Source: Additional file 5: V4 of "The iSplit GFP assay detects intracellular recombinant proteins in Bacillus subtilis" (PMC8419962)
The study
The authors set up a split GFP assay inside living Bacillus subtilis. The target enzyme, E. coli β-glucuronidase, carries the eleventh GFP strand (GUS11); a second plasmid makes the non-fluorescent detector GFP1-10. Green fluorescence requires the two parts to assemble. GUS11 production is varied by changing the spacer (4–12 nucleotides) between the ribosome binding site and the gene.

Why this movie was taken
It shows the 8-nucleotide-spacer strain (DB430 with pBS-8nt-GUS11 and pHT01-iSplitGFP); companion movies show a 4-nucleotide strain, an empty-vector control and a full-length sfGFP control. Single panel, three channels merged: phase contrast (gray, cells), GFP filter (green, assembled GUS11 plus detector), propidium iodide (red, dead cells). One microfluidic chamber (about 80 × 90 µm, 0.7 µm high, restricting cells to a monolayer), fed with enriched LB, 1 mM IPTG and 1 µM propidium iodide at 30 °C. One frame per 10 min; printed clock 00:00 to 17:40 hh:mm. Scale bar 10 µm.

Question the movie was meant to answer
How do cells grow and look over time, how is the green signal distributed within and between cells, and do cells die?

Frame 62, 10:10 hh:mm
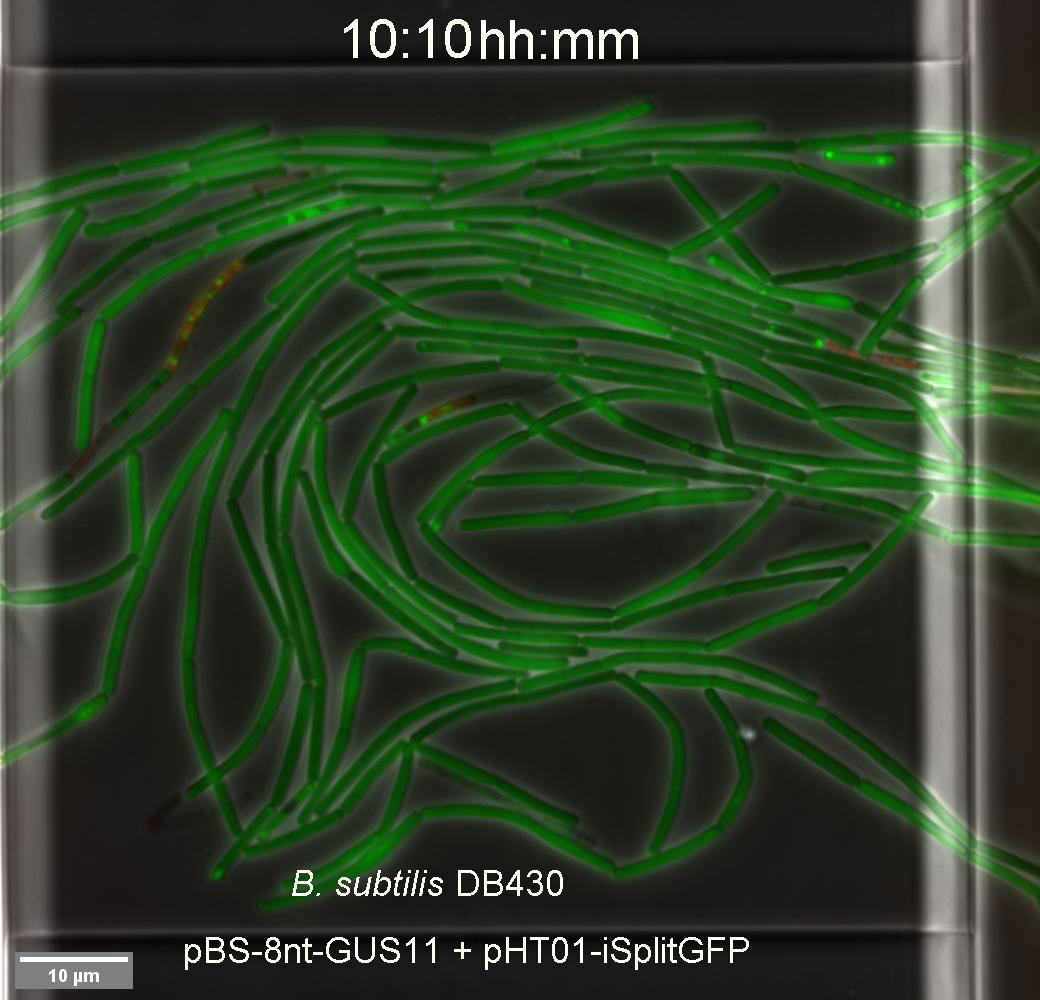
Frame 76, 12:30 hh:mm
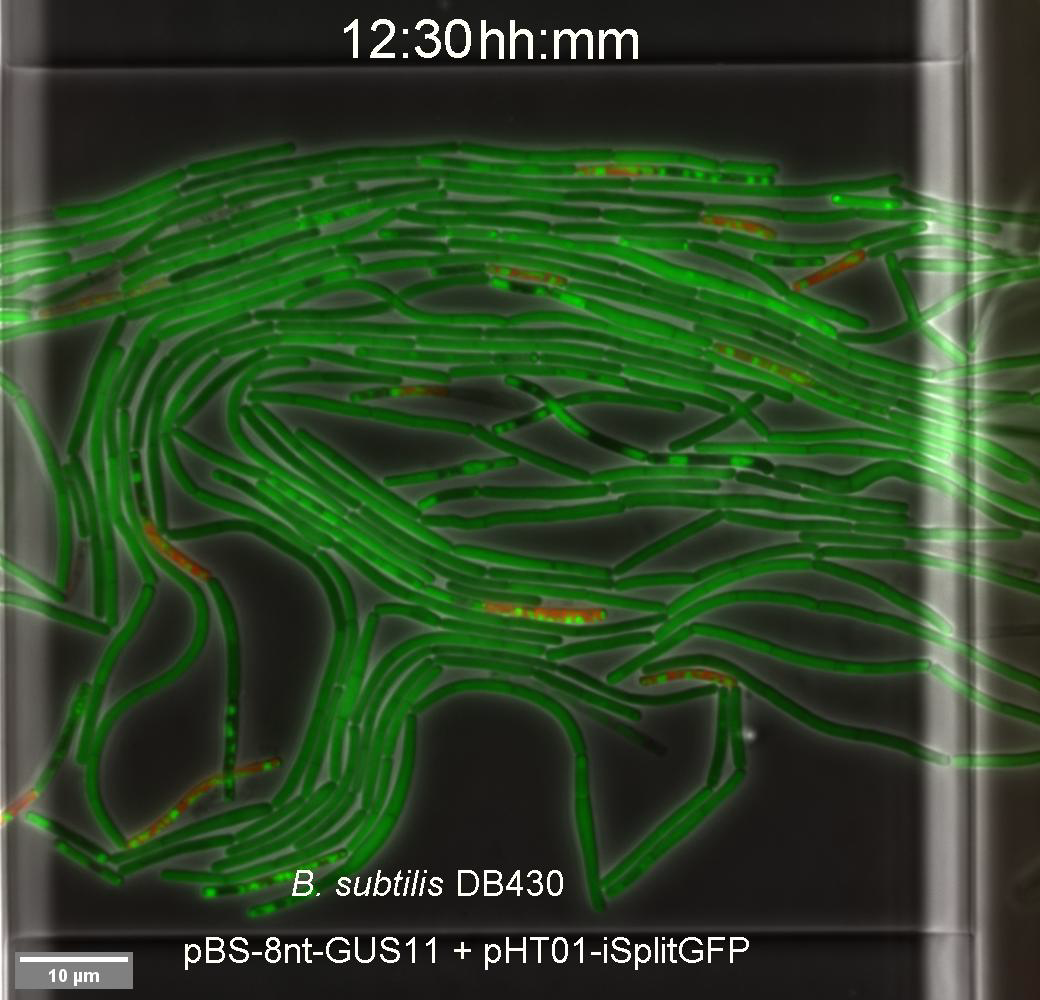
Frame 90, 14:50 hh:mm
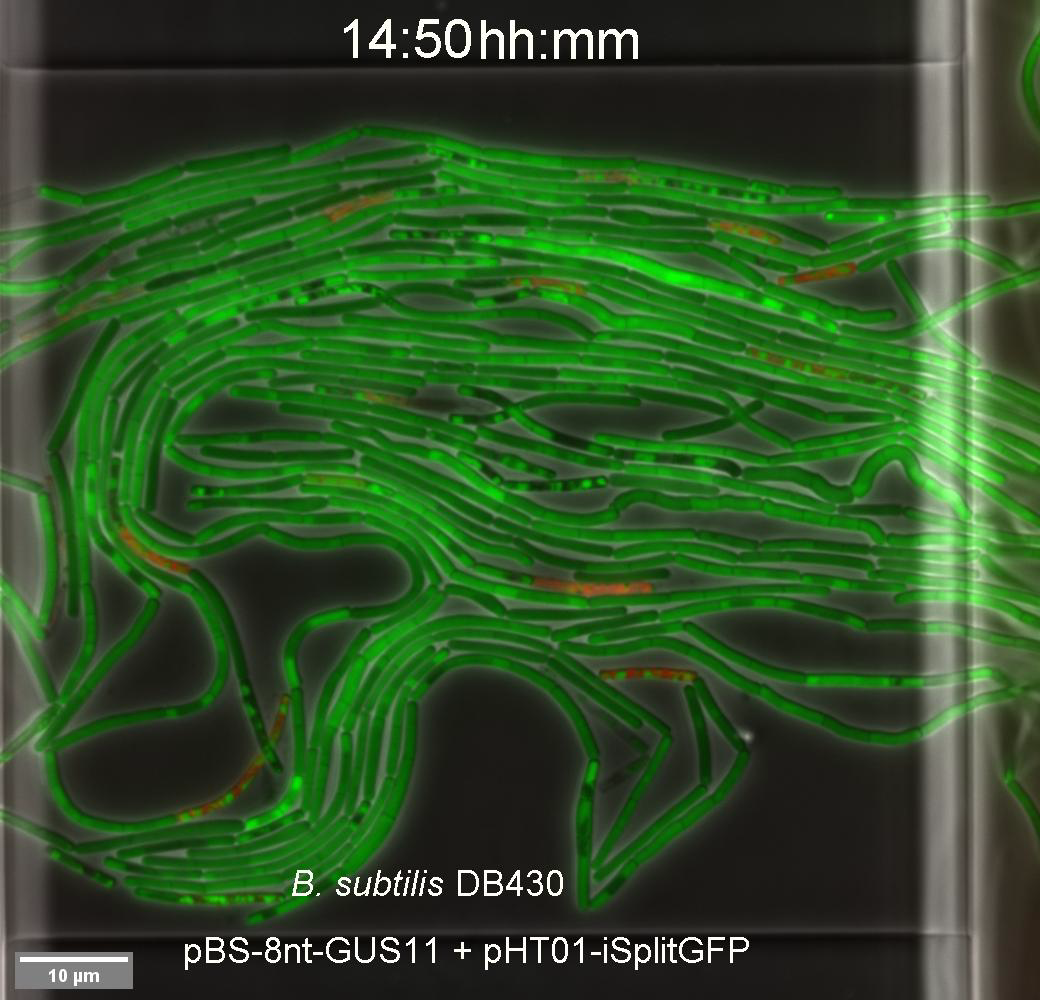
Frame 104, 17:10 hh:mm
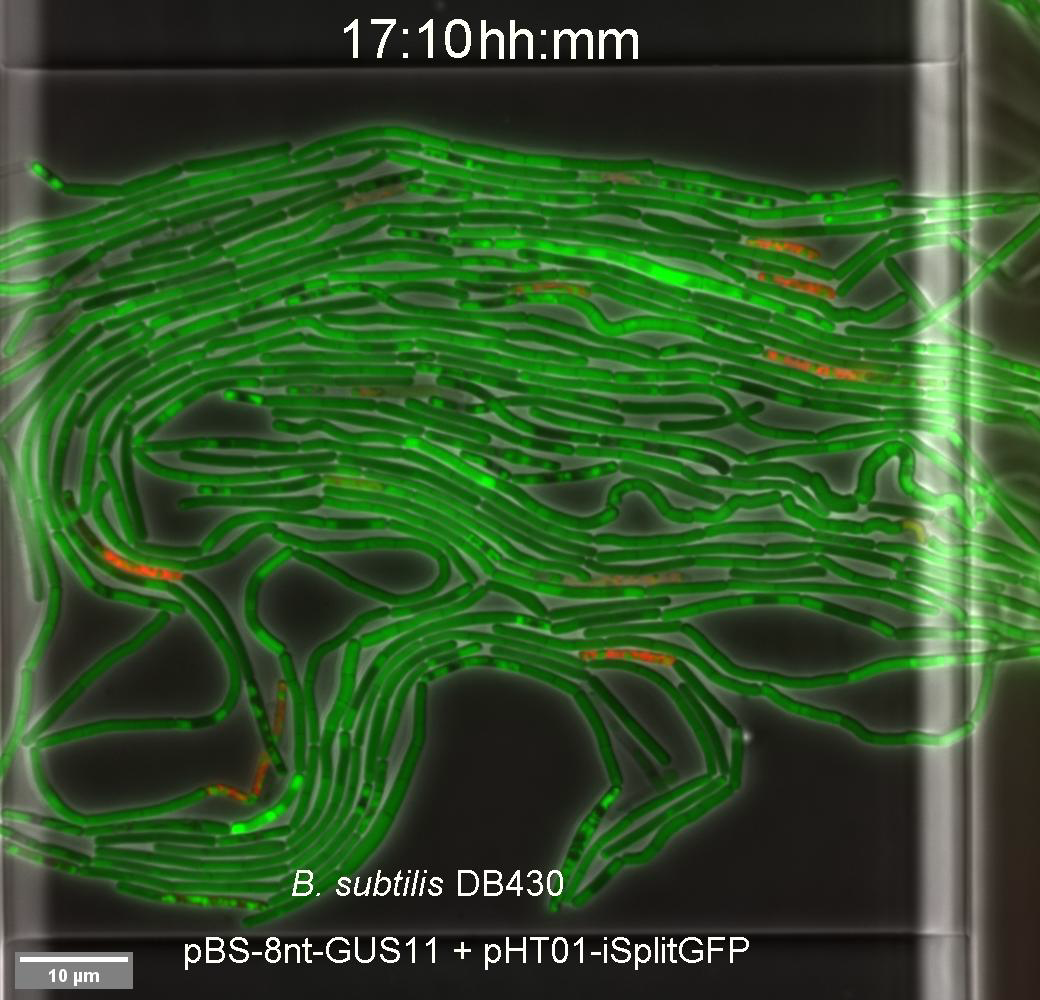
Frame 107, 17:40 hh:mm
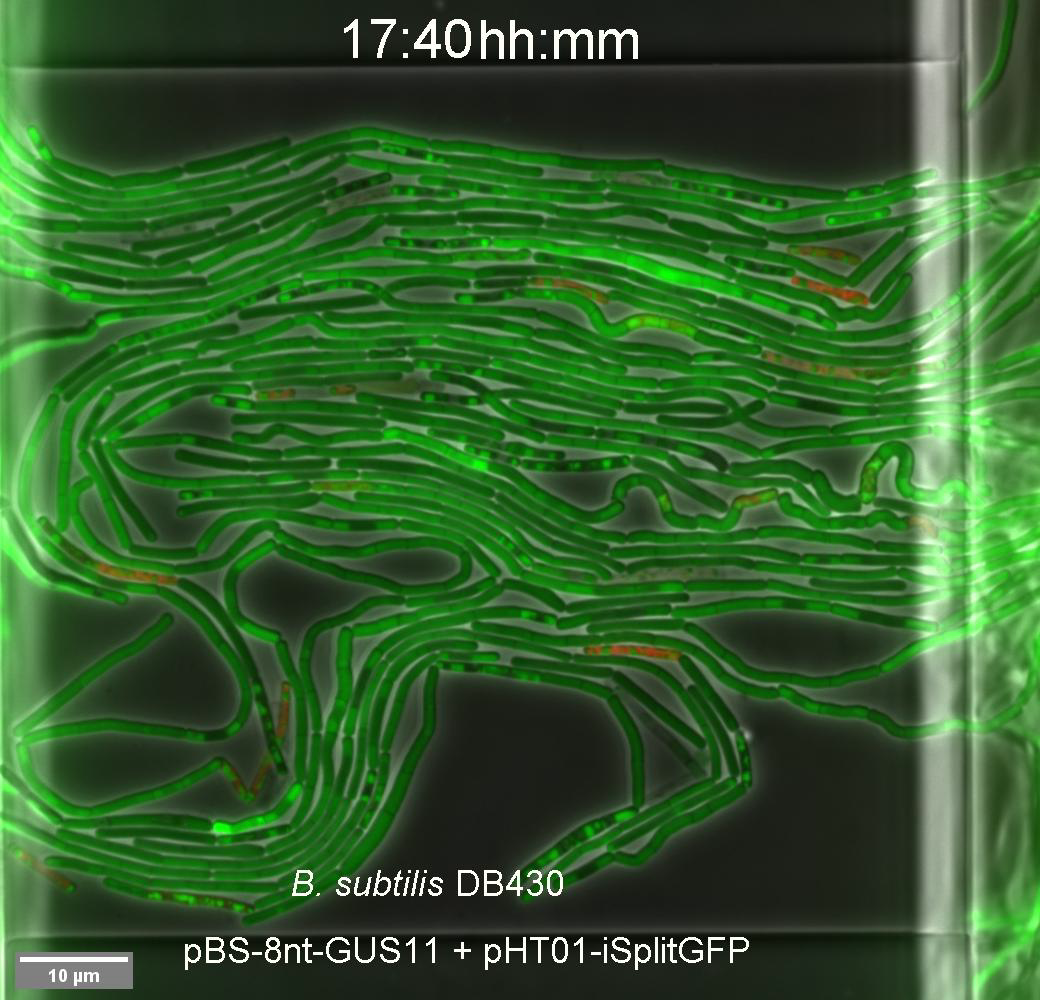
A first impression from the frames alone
Propidium iodide rises and then falls in step across unconnected corpses. Frames: signal jumps in several separate corpses at 16:40-16:50 and falls in several at 17:10-17:20, though not every corpse responds. The fall comes just before the third death burst and before a GFP-bright tangle is obvious outside both openings. Inference: permeabilised corpses may act as reporters of local dye and medium exchange. A change in supply or ionic conditions could be shared by the corpses and by the newly dying cells. This would make some death environmental and not a direct result of protein load.

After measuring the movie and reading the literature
Half the dead cells brighten, then fade, together
In one chamber, 7 of 14 tracked dead bacteria brightened with a red death dye and then faded at 17:20, within the same 40 minutes in which a red haze in the feeding channel collapsed, so something other than death alone changed the dye signal.

Cause is the untested part: flow, dye concentration and salts were not measured, no neighbouring chamber or pump record is available, and none of the 3 other movies repeats the event. What follows is one event in one chamber.

Dead Bacillus cells here hold a steady red stain for long periods. Between frames 91 and 101 none of the 14-15 tracked corpses changed by more than 15% upward or 20% downward in a 10 min step. Then, from 16:40 to 16:50, 5 of 14 brightened by 19-36% at once. From 17:10 to 17:20, 7 of 14 lost 41-59%, and those 7 include all 5 strong risers. The first reader's observation is therefore real, but it holds for about half the corpses. One brightened late, the palest began fading by 17:00, and the lower-bundle corpse rose without a comparable fall.

The first reader's refutation test was a matching step in the background. Background does change, but not in the same way. Red haze in the supply channel climbed from about 13 to 22 over some seven hours and collapsed to 12 between 16:40 and 17:20, with a small rebound at 17:10. During the rise of the corpses it fell; during their fall it fell too. That excludes a lamp or gain change as the main cause, as do the flat neighbours, and it shows that something outside the corpses changed. It also means the haze is not a simple gauge of the dye supplied.

What became of each corpse relates to its state beforehand. Those already transparent in phase ended lowest (Spearman -0.80, n=15), although two dark ones also lost about half. Empty outlines remain. Rapid dye loss from ghost cells, against plateaus in other dead cells, is already described in a perfused device, PMC5007472. Only the joint rise and fall, and its coincidence with the haze, are left as new.

My inference is that stale or nucleic-acid-rich material was cleared from the channel, changing dye binding in open corpses. Removal of out-of-focus dead cells would give the same haze, and no pulse of cell movement supports a flow change. Four corpses were already declining, so ordinary ageing contributes.

Death from the environment is not established. Five new dye-positive objects appear in frames 104-107 after none in frames 91-103, but the earlier rate was not counted the same way.

The paper uses the dye only as a live/dead mark; Fig. 6, the text and the supplement search show no dye time course. The practical lesson is modest: red intensity here does not report death alone, and old corpses can drop out of a count.

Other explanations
1) Lamp, gain or display change: about 3%. Background red falls while corpses rise, and half the corpses do not join. 2) Focus change: about 4%. Integrated signal changes, and flat corpses lie beside responders; sharpness drifts slightly, so a small contribution is not excluded. 3) Independent ageing or DNA loss in each corpse: about 18% as the whole account. For: ghosts are known to fade, and four corpses (0, 5, 7, 10) were already declining (1.71, 1.66, 1.37 and 1.29 of baseline at frame 85). Against: five simultaneous jumps after steadiness, and 5 of 5 of them falling together. 4) A lytic enzyme or other agent acting on corpses and living cells: about 9%; new deaths follow, but nothing identifies an agent. 5) Tracking or overlap error: about 6%; image strips show the rise and fall directly.

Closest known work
PMC5007472 (opened in passages) is nearest: perfused propidium iodide in a microfluidic cultivation device. Same: ghost cells that keep their shape lose dye rapidly, other dead cells hold stable plateaus, loss exceeds bleaching, and DNA loss is proposed. Differs, and left as new: the one-step rise in several corpses, their joint fall, and the coincident collapse of channel haze were not in the passages read. PMC6482146 (opened in passages): extracellular nucleic acid distorts propidium iodide viability calls in biofilms; endpoint staining, no time course. PMC4337318 (abstract only): critical aspects of the dye in viability assays.

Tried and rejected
Tests that came out against the reading or could not be run: no pulse of cell movement at frames 101-106 (median block shifts no larger than before); haze and corpses do not keep one sign of relation, and haze rebounds at frame 104; 7 of 14 corpses do not join the fall; no repeat in 0 of 3 other movies. Distance to the opening relates only weakly to peak (Spearman -0.55, p=0.03, five features tested, so not significant after correction) and not to final level; green signal does not separate responders. The death rate before frame 91 was not counted with the same new-object search, nor was that search checked against the earlier death bursts, so the five late deaths have no measured base rate. The 10:00 rearrangement cannot serve as a second example: corpses were displaced too far to follow and the haze did not shift. Rejected: a chamber-wide brightness step. An apparent rise in the full-length GFP control at 15:20-15:40 is mainly recently dead cells still reddening, with a flat channel. The first tracking run printed nothing because of a background-step error and was replaced.

